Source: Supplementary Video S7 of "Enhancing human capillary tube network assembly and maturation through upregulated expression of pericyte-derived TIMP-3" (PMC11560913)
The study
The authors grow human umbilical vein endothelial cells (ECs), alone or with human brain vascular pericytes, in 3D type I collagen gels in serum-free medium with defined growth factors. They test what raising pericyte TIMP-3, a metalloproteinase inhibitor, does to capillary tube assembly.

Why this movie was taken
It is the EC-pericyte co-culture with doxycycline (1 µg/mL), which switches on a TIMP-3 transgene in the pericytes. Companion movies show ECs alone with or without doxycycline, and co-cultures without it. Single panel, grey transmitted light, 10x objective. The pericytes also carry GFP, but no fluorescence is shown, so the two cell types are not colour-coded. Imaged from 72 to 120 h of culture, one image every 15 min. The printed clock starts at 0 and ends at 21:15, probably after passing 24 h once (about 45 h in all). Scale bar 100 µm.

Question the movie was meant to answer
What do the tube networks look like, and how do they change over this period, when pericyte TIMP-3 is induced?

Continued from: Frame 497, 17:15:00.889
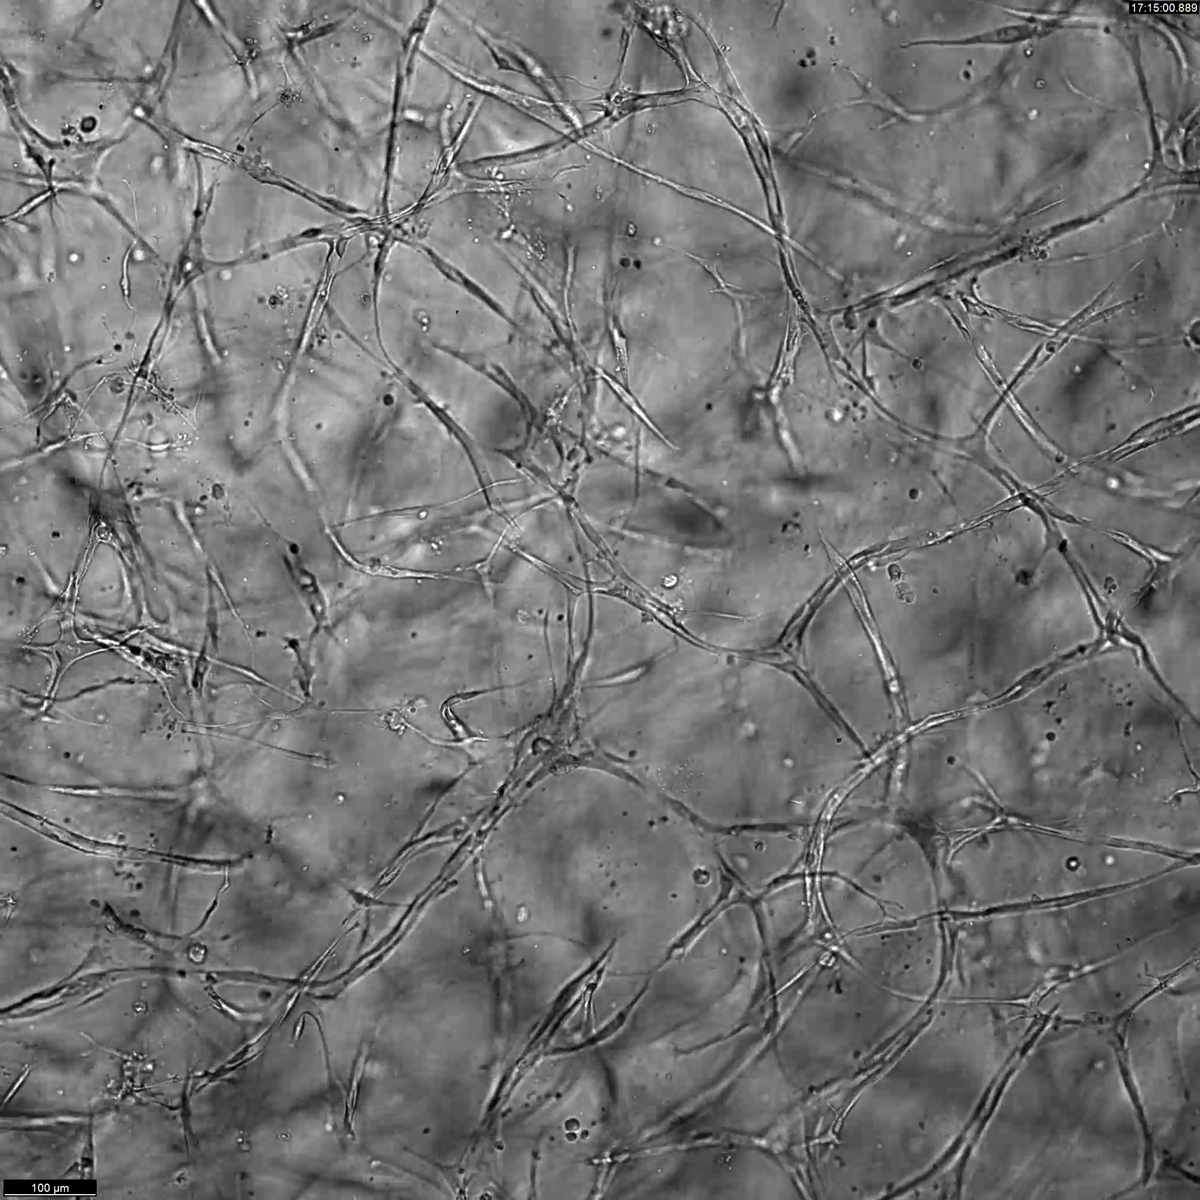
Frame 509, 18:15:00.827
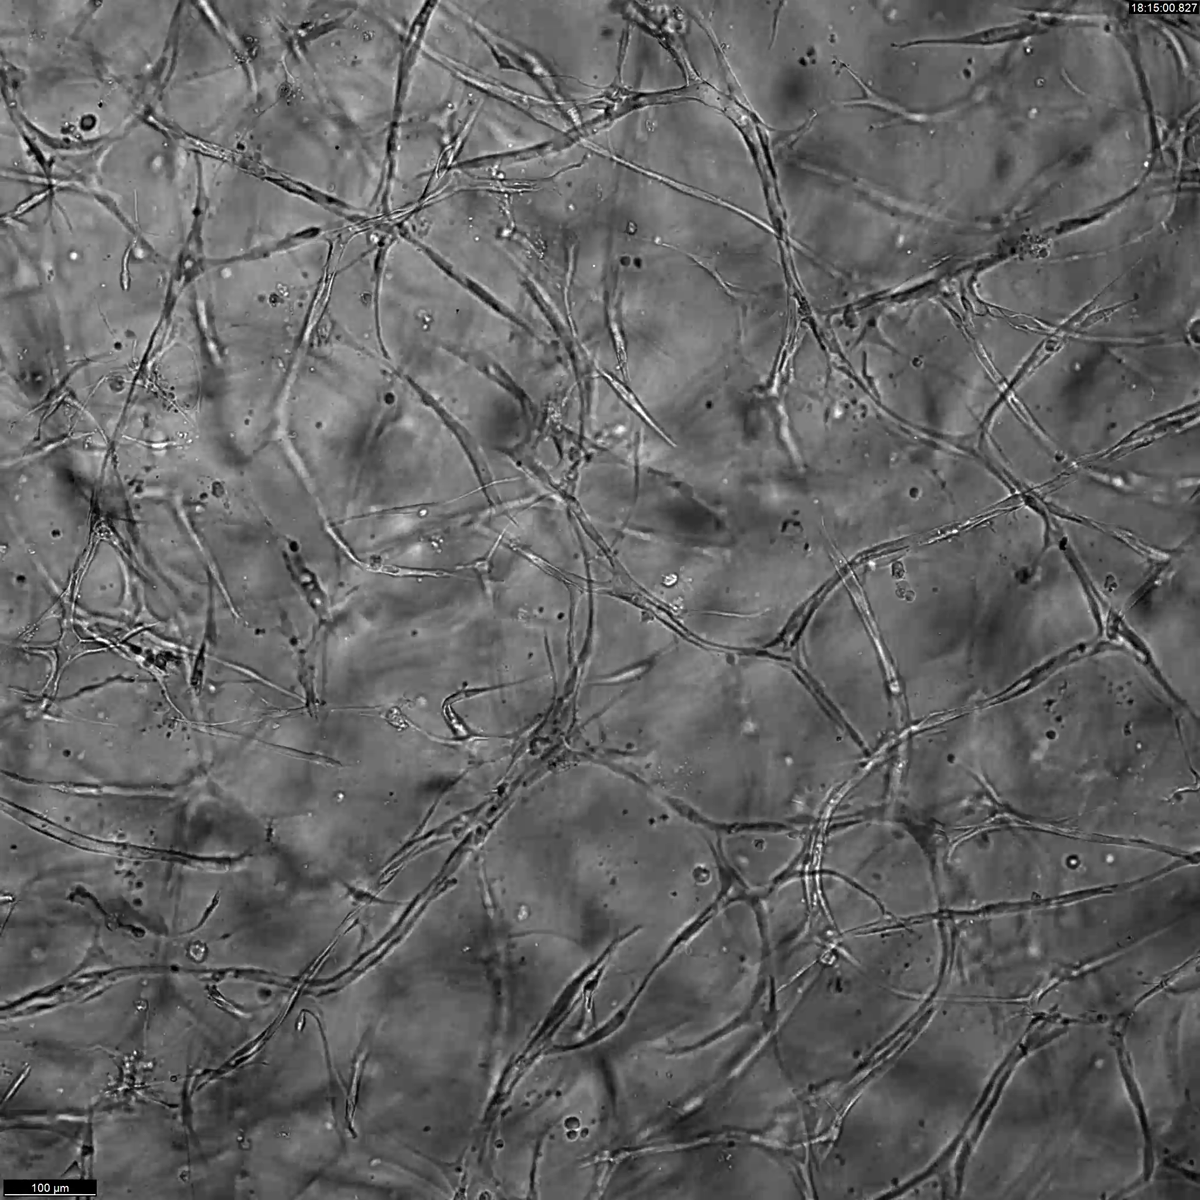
The cells are still probing the gel, but some of their newest links prove temporary. Toward the upper right, the process that the small forked cell sent down to a neighbouring branch largely fades from view, and the fine bridge below the upper-left hub also becomes hard to trace. Retraction of weakly anchored processes is likely, though a slight focus shift could hide such thin strands.

Other tips advance. The free tip of the hub's diagonal cord stretches out again to touch, or nearly touch, the cord it had left. At lower centre, a spindle-shaped cell pushes its pointed end roughly 35 µm up into the collagen, and near the large loop a curved branch lengthens until it seems to meet the cord below. At lower left, a dark cell extends away from the neighbouring hooked process, which withdraws its upper end from the cord.

The lens-shaped pair of strands near the centre keeps its outline, with only slight fading of the upper edge. Main cords persist without widening, so under TIMP-3 induction tip movement continues while the established network holds.

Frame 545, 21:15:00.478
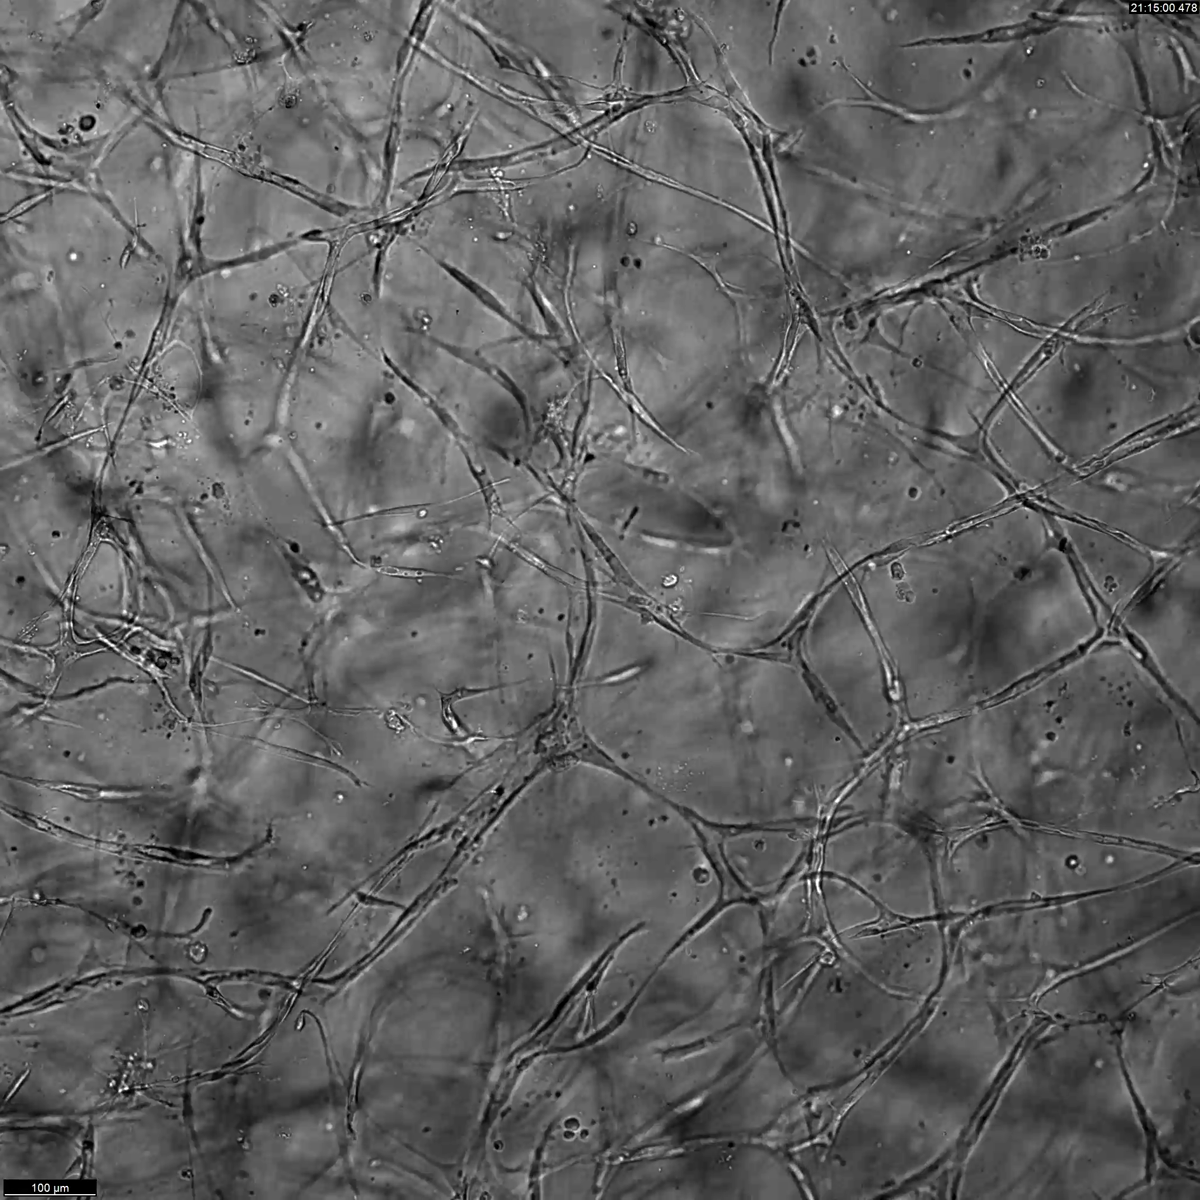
The cells are rerouting a main branch without losing it. Below the upper-left hub, the long curved process gives up its link to the hub, leaving a stub about 60 µm long, and instead joins the neighbouring descending branch. The switch takes roughly half an hour in mid-interval and then persists, so the fine bridge there, which I called probably temporary, was likely real. Tension may have broken the old link while cytoplasm filled the new one, a change needing little matrix cutting. The hub's diagonal cord also draws in at its upper end to little more than a thread, so this junction is losing arms.

On the large loop, the curved branch now meets the cord below at a thicker, triangular junction, supporting real contact. At lower left, the dark cell and hooked process appear joined into a thin, beaded strand.

The lens-shaped profile has a sharper lower edge but still looks like two strands around an out-of-focus patch. As the movie ends, pericyte TIMP-3 induction has accompanied a lasting, mobile network of mostly narrow cords. Without the labelled companion cultures, this movie cannot assign that narrowness to TIMP-3.

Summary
Endothelial cells and pericytes in collagen I maintain a branched network through protrusion, contact and contraction. Without the GFP channel, the two cell types cannot be reliably told apart. In related cultures, MT1-MMP opens matrix tunnels and pericytes keep the tubes within them narrow (PMC9441561); TIMP-3 inhibits that protease.

At 0 h, slender cords, mostly 10–15 µm across, already joined at multi-way junctions. By 11 h, the cells had merged loose processes and pruned unsupported branches. Between about 11:00 and 11:30, one upper-left segment beaded, but it later smoothed. From about 12 to 23 h, tips closed several gaps while other links broke. On the clock's second pass, a lower-right gap had closed by 05:00 (29 h elapsed). By 07:00 (31 h), three routes had met at a new far-right junction that lasted to the end, while a long cord right of centre parted and was never restored. By 21:15 (about 45 h), one main route had switched its attachment near the upper-left hub.

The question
With pericyte TIMP-3 induction, the network stays extensive, branched and narrow. Median cord width is about 12 µm at the start and at the end. A companion recording with visibly wide tubes measures about 17 µm in the same way. Cells continually add, withdraw and replace links without general collapse: about 54% of the starting in-focus network is still occupied at the end, against 20% expected by chance. Three companion recordings kept 22–38%. Their treatments are not labelled, so this comparison only hints that induction steadies the layout.

The movie therefore answers the descriptive question fairly well, but only partly answers what TIMP-3 does. Induction is not visible, lumens and pericytes are not labelled, and the sequence starts after early assembly. Narrow cords fit restrained proteolysis or pericyte support, and persistence fits protection from matrix breakdown. Continued tip movement does not contradict inhibition, because cells already in tunnels can remodel without MT1-MMP (PMC9441561).

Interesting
1. Major junctions outlast their links. The upper-left hub, left-hand branch point and central junction remain from start to end while nearby cords are replaced, although the hub is losing arms as the movie ends. Firmer adhesion or local basement membrane may anchor them. Persistence is clear; the cause is a guess. Tracking junction and link lifetimes, then staining for laminin and collagen IV and labelling both cell types, would test it.

2. Some damage is repaired and some is not. The lower-right gap closes, the beaded segment stays continuous, and a faded strand below the hub returns along its old track. The cord right of centre stays broken; its stump and an older process outline a lens-shaped profile that is probably not a lumen. Cells may reuse existing tunnels where they repair. Laser-cutting cords with collagen labelled, with and without an MT1-MMP inhibitor, would show whether regrowth follows old paths.

3. A new junction forms from free ends at the far right and lasts at least 14 h, its arms filling out after contact, whereas a thin upper-right bridge at 3 h failed within about two hours. Filling with cytoplasm may be what turns contact into a lasting link. The contrast is clear; the cause is a guess. Labelled membranes and a tracer in the lumen would show whether filling, junction proteins or a pericyte's arrival comes first.

